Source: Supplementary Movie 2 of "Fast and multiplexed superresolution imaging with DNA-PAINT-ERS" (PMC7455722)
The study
In DNA-PAINT, short dye-carrying DNA "imager strands" (IS) in solution reversibly bind a complementary "docking strand" (DS) fixed to the target. The authors test how a buffer additive (ethylene carbonate, EC), repeats of the docking sequence, and a spacer between DS and antibody affect imaging.

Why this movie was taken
To compare three imager strands on the same docking strand. Detergent-extracted U2OS cells were stained for microtubules with a secondary antibody carrying DS2-2x-PEG4. Panels: IS2-A, also called IS2 (left), IS2-B (middle), IS2-C (right). IS2-A has two binding sites on the DS; IS2-B and IS2-C have one each, starting two and four bases further downstream than the first IS2-A site. The text says the strands were imaged one after another in the same field. Each was at 2 nM, labelled with CF660R, in buffer C with 12.5% EC. Spots are single-molecule fluorescence signals; colour appears to show intensity (black to white). 50 ms per frame, 200 frames, clock 0.00 to 9.95 s, real-time playback. Scale and whether panels share one contrast setting are not stated.

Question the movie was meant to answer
How do the localization kinetics of the three imager strands compare on the same docking strand?

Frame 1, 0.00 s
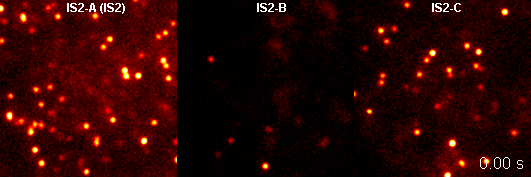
The specimen is the microtubule network of extracted, presumably fixed, U2OS cells, so the only dynamics expected are those of DNA pairing on antibody-bound tubulin. Each secondary antibody holds docking strands away from its surface on a PEG spacer, and CF660R imager strands diffuse in from solution, hybridize briefly and fall off. Free strands move too fast to form a spot within 50 ms and blur into background, whereas a bound strand stays put and appears as a point. In DNA-PAINT generally, ethylene carbonate weakens base pairing and so speeds release. The movie tests how sequence register and site number change this cycle: IS2-A can pair at two positions, IS2-B and IS2-C at one each.

At this instant many docking strands are occupied by IS2-A, with roughly forty spots, some closely paired; IS2-C occupies somewhat fewer, and IS2-B only a handful, mostly faint. Faint spots may be pairings that filled only part of the exposure, or targets out of focus. One frame reports occupancy, which mixes binding and release rates, so IS2-B may bind rarely or leave quickly. The stronger haze with IS2-A could come from out-of-focus bound strands, but unknown contrast settings limit brightness comparisons. Too few sites are lit to trace microtubules.

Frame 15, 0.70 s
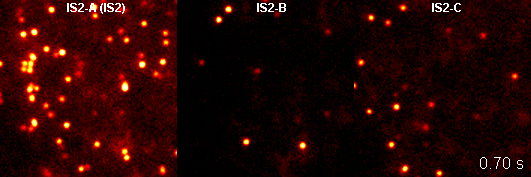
All three imager strands keep cycling on and off the docking strands, but IS2-A stays bound longer. Several IS2-A spots hold their position for hundreds of milliseconds, one from about 0.10 s to now, and a short row of three shines from 0.25 to 0.45 s before vanishing by 0.60 s. Most IS2-B and IS2-C spots are replaced within 0.1–0.2 s. One IS2-C spot is lit in every exposure so far at nearly constant brightness. That favours one lasting emitter, perhaps a stuck strand: where imagers exchange continuously on a DNA handle, the signal fluctuates with short gaps, whereas a fixed dye stays on until it bleaches (PMC8295357).

IS2-A occupancy stays near forty while its sites change, as expected for binding balanced by release. Its longer stays suggest slower unpairing as well as the extra binding opportunity of a second site, though rebinding at one antibody could mimic a long stay. IS2-B remains sparse. IS2-C now lights about seventeen sites, down from about twenty-five, so the opening frame understated its gap from IS2-A. Short files of IS2-A spots probably mark antibodies along single microtubules.

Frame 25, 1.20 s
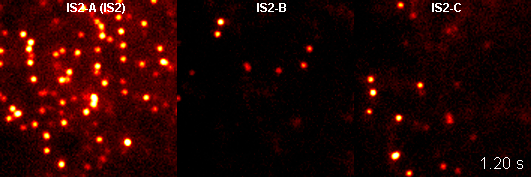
The docking strands keep exchanging imager strands, and turnover along a file now makes the microtubules easier to infer. Near one margin of the IS2-A field, the crowded group bound at 0.70 s has largely gone by 0.95 s, and other sites along roughly the same line light up by 1.20 s. A curved chain of mostly weaker spots at 1.05–1.10 s probably marks another filament. IS2-A occupancy climbs to about fifty-five at 1.20 s, which may be chance synchrony rather than a shift in binding equilibrium.

Several IS2-A sites stay occupied from 0.70 to 1.20 s, but the strands overlap more in dwell time than my last note implied. One IS2-B site is lit in every exposure from 0.80 to 1.20 s at a steady level, and besides the constant IS2-C site, two dimmer ones do the same from 0.70 to 1.10 s. A steady level without dark exposures favours single long pairings over rapid rebinding. Most other IS2-B and IS2-C sites turn over quickly, and IS2-B stays the sparsest.

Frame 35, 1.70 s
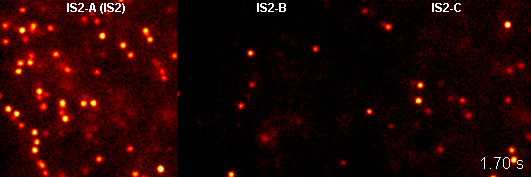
The docking strands keep exchanging imager strands. IS2-A occupancy falls back from about fifty-five sites to just over forty, which fits the earlier peak being a chance fluctuation in independent binding and release rather than a shift in equilibrium.

The clearest filament yet appears at 1.45 s, when IS2-A lights five sites in a nearly straight file, probably antibodies along one microtubule. Four of these sites were already occupied at 1.20 s. By 1.55 s most have gone dark while one end site stays lit to 1.70 s, so neighbours on the same filament release separately. A tight bright IS2-A pair likewise holds from 1.30 to 1.45 s and is gone by 1.55 s.

IS2-B varies from about three to around ten but stays sparsest. Two IS2-C sites are lit in every exposure from 1.20 to 1.70 s. One is the site constant since the start. The other keeps a steady level apart from a brief brightening near 1.40 s, when a close neighbour probably joined, so one long pairing is more likely there than a string of visits. Bleaching and release still cannot be told apart when any spot ends.

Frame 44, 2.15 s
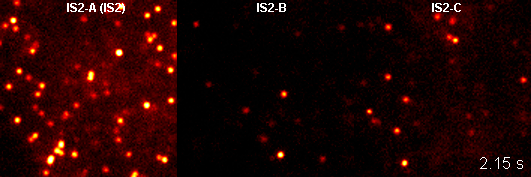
The docking strands keep exchanging imager strands with no net shift, and several visits now have readable starts and ends. One isolated IS2-A site lights by 1.80 s, stays bright to 2.10 s and is dark at 2.15 s: a stay of about 0.3 s with an abrupt end, as expected for a single release or bleaching step. Another holds to 2.00 s but is brightest at 1.80 s, perhaps because two strands briefly shared one antibody or nearby antibodies. The three-site file lit at 1.70 s loses most of its signal by 1.80 s, so these neighbouring stays vary widely.

IS2-B remains sparsest. Its brightest pairings at 1.85 and 2.00 s are brief, though one dim, diffuse site persists, probably out of focus. IS2-C also shows bursts of 0.1–0.15 s, but three of its sites are lit in every exposure from 1.70 to 2.10 s at steady levels. One of these starts weakly at 1.70 s and is weak again at 2.15 s, a well-bounded pairing of about 0.4 s; another has been on since 1.35 s. Only the third, constant since the opening frame, has shown neither a start nor an end, so a stuck strand is plausible there.

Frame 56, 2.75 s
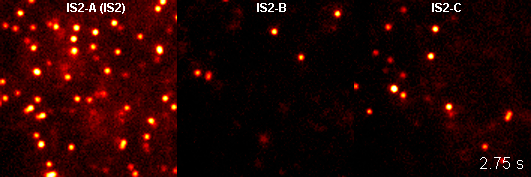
The docking strands keep cycling with no clear net shift, and IS2-A combines visits of about a second with rapid filament-scale turnover. At 2.55 s it lights a file of about five sites, probably along one microtubule; only the lower ones were occupied at 2.45 s, and the file has mostly broken up by 2.65 s. A dim site near the file, lit since about 1.85 s, keeps a steady level to 2.70 s and is dark at 2.75 s, as expected for one long pairing. A bright site elsewhere, on since 1.75 s, is still lit at 2.75 s, and another lasts from 2.15 to 2.60 s. A very bright, elongated spot at 2.65 s is gone 0.1 s later, probably two or more strands on closely spaced antibodies.

IS2-C is briefly dense, with a chain at 2.55 s in a similar part of the field, perhaps the same filament. One of its sites turns on at 2.30 s and stays bright to 2.75 s. That clear start makes a permanently stuck strand unlikely there, so long IS2-C visits need not all be artefacts. IS2-B remains sparsest, with no bright pairing at 2.45 s.

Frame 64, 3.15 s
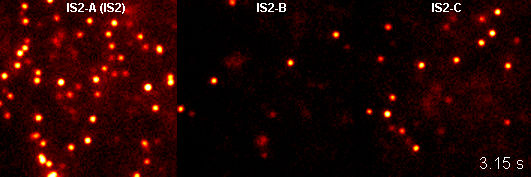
The docking strands keep exchanging imager strands at roughly steady occupancy, and several visits now show clear ends. A group of three bright IS2-A sites, present at 2.75 and 2.80 s, loses its neighbours one by one: the upper is gone and the lowest greatly weakened by 2.90 s, while the middle persists to 2.95 s and is dark by 3.00 s. By 3.15 s four other sites form a short file, probably antibodies along one microtubule, yet one has been bright since 2.95 s, so they filled independently. Another IS2-A site stays lit throughout but dims after 2.75 s, perhaps losing one of two nearby strands.

The brightest IS2-C site, probably the one that turned on by 2.35 s, lasts to 3.00 s and is gone by 3.10 s. Its disappearance further argues against permanent sticking, though not against rapid rebinding. A dimmer, steady IS2-C site remains suspect. IS2-B stays sparsest, but two of its sites hold for about 0.15–0.2 s, so low occupancy probably reflects infrequent binding as well as fast release.

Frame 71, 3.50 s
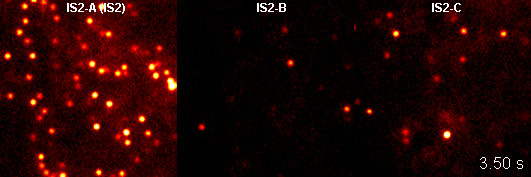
The docking strands keep exchanging imager strands without a net shift, and IS2-B matches its longest stay so far: one site is lit in every exposure from 3.15 to 3.50 s, about as long as its visit near 1 s. Its steady level points to one long pairing rather than rapid rebinding, so IS2-B's few spots are not all brief. Another IS2-B site ends between 3.30 and 3.40 s.

IS2-A strands light an oblique file at 3.25 s, probably along one microtubule. By 3.30 s some signals merge into bright shapes elongated along it, suggesting strands on antibodies too close to resolve, and most of the file has faded by 3.50 s. One nearby IS2-A visit starts by 3.30 s and is over at 3.50 s, lasting about 0.2 s.

IS2-C also traces a probable filament: its file of four or five sites at 3.15–3.25 s loses most of its signal by 3.30 s. The constant IS2-C site outlasts that turnover and still shows no dark exposure, which favours a lasting emitter over repeated rebinding.

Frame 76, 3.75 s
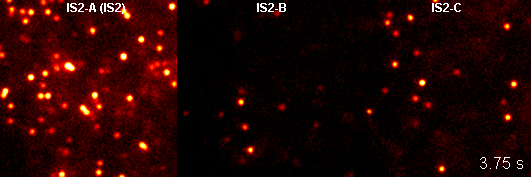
The docking strands keep exchanging imager strands without a clear net shift. IS2-A lights a very bright elongated shape by 3.60 s that lasts to 3.75 s, while a third site at its end is dark by 3.70 s; probably two or more closely spaced antibodies are occupied at once. A second such doublet appears by 3.70 s. Nearby, one IS2-A site stays lit throughout and its close neighbour joins only at 3.70 s, so adjacent sites again fill independently.

Every distinct IS2-B site lit at 3.50 s is dark by 3.60 s. This includes the long visit in my last note, so permanent sticking is unlikely there. IS2-B then fills three sites in a short file, probably along one microtubule: the first from 3.60 s, the next from 3.70 s and the last at 3.75 s.

IS2-C's brightest site goes dark within one frame, while other visits start by 3.60 s and fade by 3.75 s. The constant site persists at an unchanged level, again more like one stuck emitter than rapid rebinding.

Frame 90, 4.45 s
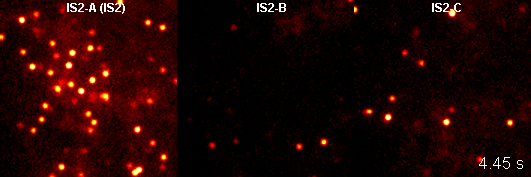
The docking strands keep exchanging imager strands, but IS2-A occupancy falls from about forty-six sites at 3.75 s to about thirty-five around 4.25–4.40 s, and is only thirty-eight at 4.45 s. IS2-C dips too, from eighteen to about eleven, so this could be chance. Both very bright IS2-A doublets from my last note are gone by 3.85 s, yet a nearby pair of sites is lit at every visible time point from 3.75 to 4.20 s, then dark by 4.35 s. Another doublet forms by 4.00 s and clears by 4.20 s, when a bent chain of mostly dim sites briefly lights, probably along one microtubule. One dim IS2-A site, on since 3.70 s, outlasts all this turnover without a dark exposure, so it is probably one long pairing.

IS2-B's three-site file breaks up unevenly: the middle site is dark by 3.85 s and both ends by 4.00 s, as expected if neighbouring antibodies release independently. IS2-C's brightest burst, at 3.85 s, is gone by 4.00 s, whereas two sites hold from 4.20 to 4.45 s. Its constant site persists while a close neighbour comes and goes, strengthening the case for a lasting emitter.

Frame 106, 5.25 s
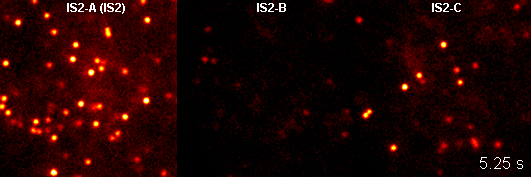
The docking strands keep exchanging imager strands. IS2-A recovers to about forty-five sites at 4.50–4.75 s, then settles between thirty-six and about forty, and its haze is weaker than in the first seconds. Its bound strands remain as bright and sharp as before, so fading light or lost focus explains this poorly. Loss of docking sites to dye-generated reactive oxygen is known in DNA-PAINT (PMC6321339) and is one possible cause.

The dim IS2-A site from my last note lasts to 5.00 s and then vanishes in one step, about 1.3 s after it appeared, so it was not permanently stuck. A bright site lit from 4.55 to 5.00 s is dark by 5.10 s. Nearby, two adjacent bright sites are occupied at 4.60 and 4.70 s but not at 4.85 s, so stays again vary. A bent chain of about six sites at 5.00 s, probably antibodies along a microtubule, has largely emptied by 5.10 s.

IS2-B loses all its 4.45 s sites by 4.60 s, then makes scattered visits and is nearly empty at 5.25 s. IS2-C's brightest 4.45 s sites are also gone by 4.60 s, although another is occupied from 4.85 to 5.10 s. Its constant site persists as a neighbour joins by 5.25 s.

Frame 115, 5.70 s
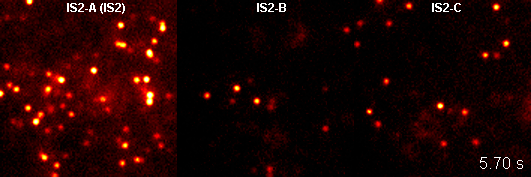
The docking strands keep exchanging imager strands without a clear net shift, and single visits are better bounded here. One isolated IS2-A site is empty at 5.25 s, lit by 5.30 s, dim at 5.55 s and dark at 5.60 s: a stay of about 0.25 s whose weak last exposure fits release or bleaching partway through it. A triplet of IS2-A sites fills unevenly: the first by 5.40 s, two neighbours by 5.50 s. Both neighbours are dark at 5.60 s, while the first lasts to 5.70 s. A file of IS2-A sites, probably on one microtubule, is lit by 5.60 s and largely remains at 5.70 s.

IS2-B goes from nearly empty to a short file of three bright sites at 5.40 s. Two are gone by 5.50 s, but the third stays lit to 5.70 s at a steady level, so occasional long IS2-B pairings recur. IS2-C's constant site persists at the same level after its closest partner leaves by 5.40 s, so its signal does not depend on that partner.

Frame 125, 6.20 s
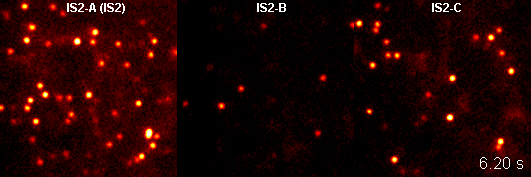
The docking strands keep exchanging imager strands without a clear net shift. By 5.80 s IS2-A fills three sites in a short oblique file, probably antibodies along one microtubule, beside a site already occupied at 5.70 s. Most of the file is empty by 5.95 s, but one member stays lit to 6.05 s, is dim at 6.10 s and is dark at 6.20 s. Its stay of roughly 0.3 s ends in weak signal, fitting release or bleaching partway through an exposure. A curved IS2-A file with a very bright doublet is complete by 6.05 s and largely holds to 6.20 s.

IS2-B loses every 5.70 s site by 5.80 s, including the longer visit, so that strand was not permanently stuck. IS2-C rises from under ten sites at 6.10 s to about twenty at 6.20 s, probably chance synchrony. Its constant site persists after its neighbour leaves by 6.05 s, still without a dark exposure, so a lasting emitter remains the better reading.

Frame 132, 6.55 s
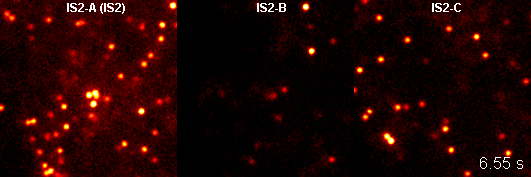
The docking strands keep exchanging imager strands without a clear net shift, and one long IS2-A visit again outlasts its neighbours. This site is lit at every visible time point from 6.20 to 6.55 s. Two sites beside it form a short oblique file at 6.25–6.30 s, probably along one microtubule, but the middle one is dark by 6.40 s. From 6.45 s new neighbours fill on its other side, building the bright cluster at 6.55 s, so antibodies here are dense. Near one margin a dimmer IS2-A site turns on between 6.20 and 6.25 s and holds a steady level to 6.55 s. The bright doublet of the earlier curved file weakens by 6.25 s and is gone by 6.30 s.

IS2-B gives its best-bounded stays: two sites are dark at 6.25 s, lit from 6.30 to 6.45 s and dark at 6.50 s, roughly 0.15–0.2 s. A third is faint at 6.40 s, brightest at 6.45 s and gone by 6.55 s; its weak start fits binding partway through an exposure.

IS2-C occupancy dips by 6.40 s and recovers to about twenty-five, supporting chance fluctuation. Its constant site gains a lasting partner by 6.30 s.

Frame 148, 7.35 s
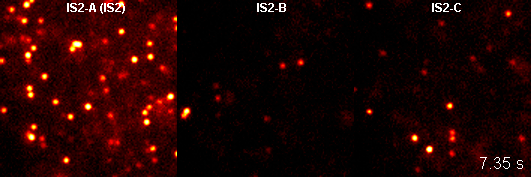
The docking strands keep exchanging imager strands without a clear net shift, and long IS2-A visits sit among faster ones. The bright cluster at 6.55 s is gone by 6.70 s, when another crowded group of antibodies holds about five strands. Its central site, lit continuously since 5.25 s, stepped down in brightness before going dark by 6.80 s, probably two or more overlapping strands leaving separately; two more members are dark by 6.95 s. One member, unlit at 6.55 s, is lit in every exposure from 6.70 to 7.35 s at a fairly steady level while new neighbours fill around it, so a long pairing is local to that antibody. The dim site near the margin, on since 6.25 s, is also still lit.

IS2-B contrasts sharply: its distinct sites are replaced at every visible step, 0.1–0.15 s apart, as expected for fast release.

IS2-C is intermediate. One member of its bright 6.55 s doublet leaves by 6.70 s, the other between 6.80 and 6.95 s; another bright site lasts from 6.95 to 7.20 s. Its constant site outlasts all this, and even its recent partner, gone by 6.70 s, strengthening the case for a lasting emitter.

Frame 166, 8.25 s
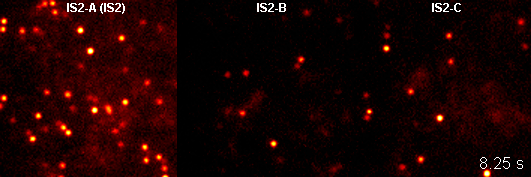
The docking strands keep exchanging imager strands, and IS2-A again spans the widest range of stays. Its brightest cluster shrinks to one site by 7.50 s and is empty by 7.65 s. One modest site starts between 7.65 and 7.80 s and is lit at each visible time point to 8.25 s. A long file near one margin, probably antibodies along one microtubule, refills repeatedly and then largely empties by 8.25 s, when IS2-A occupancy drops to about thirty, its lowest so far. One member is lit from 7.35 to 8.10 s at a nearly constant level and dark at 8.25 s, so it was probably one long pairing rather than a permanently stuck strand. The dim site beside this file has now been lit for 2 s without a dark exposure, so sticking is plausible there.

IS2-B turns over almost completely, though a few sites span one or two 0.15 s steps.

IS2-C's bright site lasts from 7.35 to 7.80 s at a steady level and is gone by 7.95 s. Its constant site persists as neighbours come and go, still fitting one lasting emitter.

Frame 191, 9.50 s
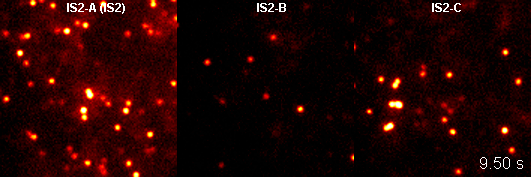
The docking strands keep exchanging imager strands without a clear net shift, as IS2-A occupancy recovers from its dip to about forty. At 8.45 s, IS2-A lights an oblique file of about six sites, probably antibodies along one microtubule. Most of these are dark by 8.65 s, although its bright end site remains lit and a neighbour occupied since 8.25 s lasts until then. Farther along, a tight group of IS2-A sites is lit by 8.90 s, and at least two of its positions are occupied at every visible time point to 9.50 s. Dense antibodies with overlapping visits explain this as well as single long pairings. Elsewhere one IS2-A site, on since 7.40 s, ends abruptly just after 9.25 s: a steady stay of about 1.9 s.

Most IS2-B sites are replaced at each visible step of 0.2–0.25 s, but one is lit in every exposure from 8.70 to 9.10 s and another to 9.05 s, so occasional IS2-B pairings last about 0.4 s. A compact IS2-C group at 8.90 s is gone by 9.10 s, and three bright doublets, probably paired nearby strands, appear between 9.30 and 9.50 s. IS2-C's constant site outlasts a neighbour gone by 8.65 s and still shows no dark exposure.

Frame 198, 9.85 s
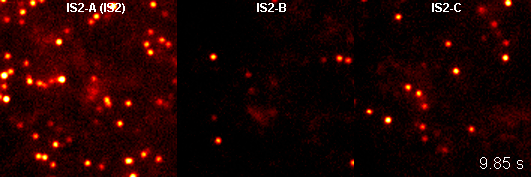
The docking strands keep exchanging imager strands, and IS2-A occupancy stays near forty, below the forty-five or so of the first four seconds. IS2-A fills a file outward from one site occupied from 9.50 s: faint neighbours join by 9.70–9.75 s, a very bright member by 9.80 s, and by 9.85 s about six sites mark a probable microtubule as the founding site dims. Another bright IS2-A site holds to 9.80 s and is weak at 9.85 s, fitting release or bleaching. The long-occupied group from my last note has lost its bright sites by 9.85 s, so permanent sticking is unlikely there.

IS2-B stays sparsest, but one site appears dimly at 9.60 s and remains lit to 9.85 s, so its visits are not uniformly brief. Its diffuse patch at 9.75–9.80 s is probably out-of-focus dye.

IS2-C's three bright doublets lose members unevenly and are all dark by 9.70 s, while another site lasts from 9.55 to 9.85 s. Its constant site persists. IS2-A still has the highest occupancy, IS2-B the lowest and IS2-C lies between.

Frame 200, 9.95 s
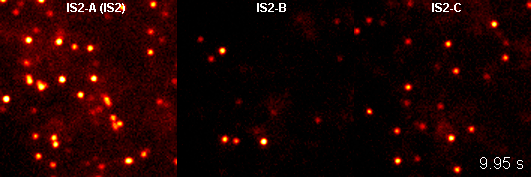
The docking strands keep exchanging imager strands to the end, and consecutive exposures now show how differently the pairings survive. IS2-A holds many sites through all three exposures, including a very bright one at the end of the file in my last note, although a dimmer member beside it is lost by 9.90 s. Several neighbours appear weakly at 9.90 s and brighten at 9.95 s, as expected if strands paired partway through an exposure. IS2-A also makes short visits: one bright site is lit only at 9.90 s. Its dim site near the margin is still on, steady for about 3.7 s, so it too may be a stuck strand.

Every bright IS2-B site at 9.85 s is dark or nearly so by 9.95 s, when a new set is occupied, so its longer visit was not permanently stuck. IS2-C keeps about six sites throughout, including the one never seen dark, while others turn over.

Because the same field was reportedly imaged in turn, antibody density is unlikely to explain the ranking. A second site could raise IS2-A's binding rate; its longer stays probably also need slower unpairing, or a strand shifting between its two sites without leaving.

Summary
In this specimen only DNA pairing is evidently dynamic. Docking strands on microtubule-bound antibodies capture imager strands from solution, hold them briefly and release them, while unbound strands blur into haze. All three strands kept cycling for 9.95 s. IS2-B and IS2-C held steady at about five and sixteen occupied sites, as expected when binding balances release. IS2-A drifted down, from about forty-six sites in the first 4 s to about thirty-nine afterwards, with a peak near fifty-five at 1.20 s and lows near thirty at 8.25 and 9.95 s.

IS2-A visits ranged from one exposure to almost 2 s (7.40–9.30 s). Its neighbouring sites filled and emptied separately, briefly tracing probable microtubules (1.45, 2.55, 8.45 s). IS2-B was mostly replaced within 0.1–0.2 s (6.30–6.45 s), with rare stays near 0.4 s (3.10–3.50, 8.70–9.10 s). IS2-C mixed short bursts with longer visits, such as 2.30–3.00 s. No frame shows the whole network, but summed over time the spots line up along similar filaments in all three panels.

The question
The movie answers it largely. Occupancy ranks IS2-A > IS2-C > IS2-B for two reasons. Visible IS2-A visits begin about 3.2 times as often as IS2-B's, and IS2-C's about 1.7 times. Mean visible stays are also longest for IS2-A: about 0.22 s, against 0.14 s for IS2-C and 0.10 s for IS2-B. The ranges overlap, as expected for random release. IS2-C visits start about half as often as IS2-A's, which fits one site instead of two. IS2-B's start less often still, but its stays are close to the 50 ms exposure, so some are probably missed. IS2-B and IS2-C each have one site, so their different stays suggest that sequence register sets pairing strength; IS2-A's longer stays suggest slower unpairing or movement between its two sites. Bleaching resembles release, but the same dye lasts 1–2 s on some IS2-A sites, so bleaching alone should not set the shorter stays. Strands that fill a whole exposure look about equally bright in the three panels, so contrast is unlikely to create the ranking. The counts depend on a brightness threshold, but the ranking does not.

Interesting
1. One IS2-C site is lit in all 200 exposures, with no dark gap and nearly constant brightness. Exchange would make the signal fluctuate with short gaps (PMC8295357), so one lasting emitter is likelier. Its image is about 15% narrower than those of bound strands, so it may not be an ordinary imager; debris or a camera defect is possible. A dim IS2-A site is likewise steady from 6.25 s to the end, but with normal width. Test: wash out the imager, image a sample lacking docking strands, and see whether the spots move with the stage.

2. Most long stays need no special state: a simple random-release distribution predicts nearly all of them. Exceptions are a steady IS2-C stay of about 1.9 s (1.35–3.25 s) and a few IS2-A stays beyond 1.5 s. Nonspecific sticking or a more stable pairing could explain these; overlapping strands explain some IS2-A cases. Test: fit dwell times for antibodies carrying one docking strand, at several laser powers.

3. IS2-A occupancy and haze both decline, while its bound spots keep their brightness and sharpness, so dimming light or defocus is unlikely. Haze also falls in the IS2-C panel, without fewer spots. Docking sites are known to be lost through dye-generated reactive oxygen (PMC6321339), but 10 s is short, and bleaching of out-of-focus dye is an alternative for the haze. Test: repeat at lower laser power and with an oxygen scavenger.

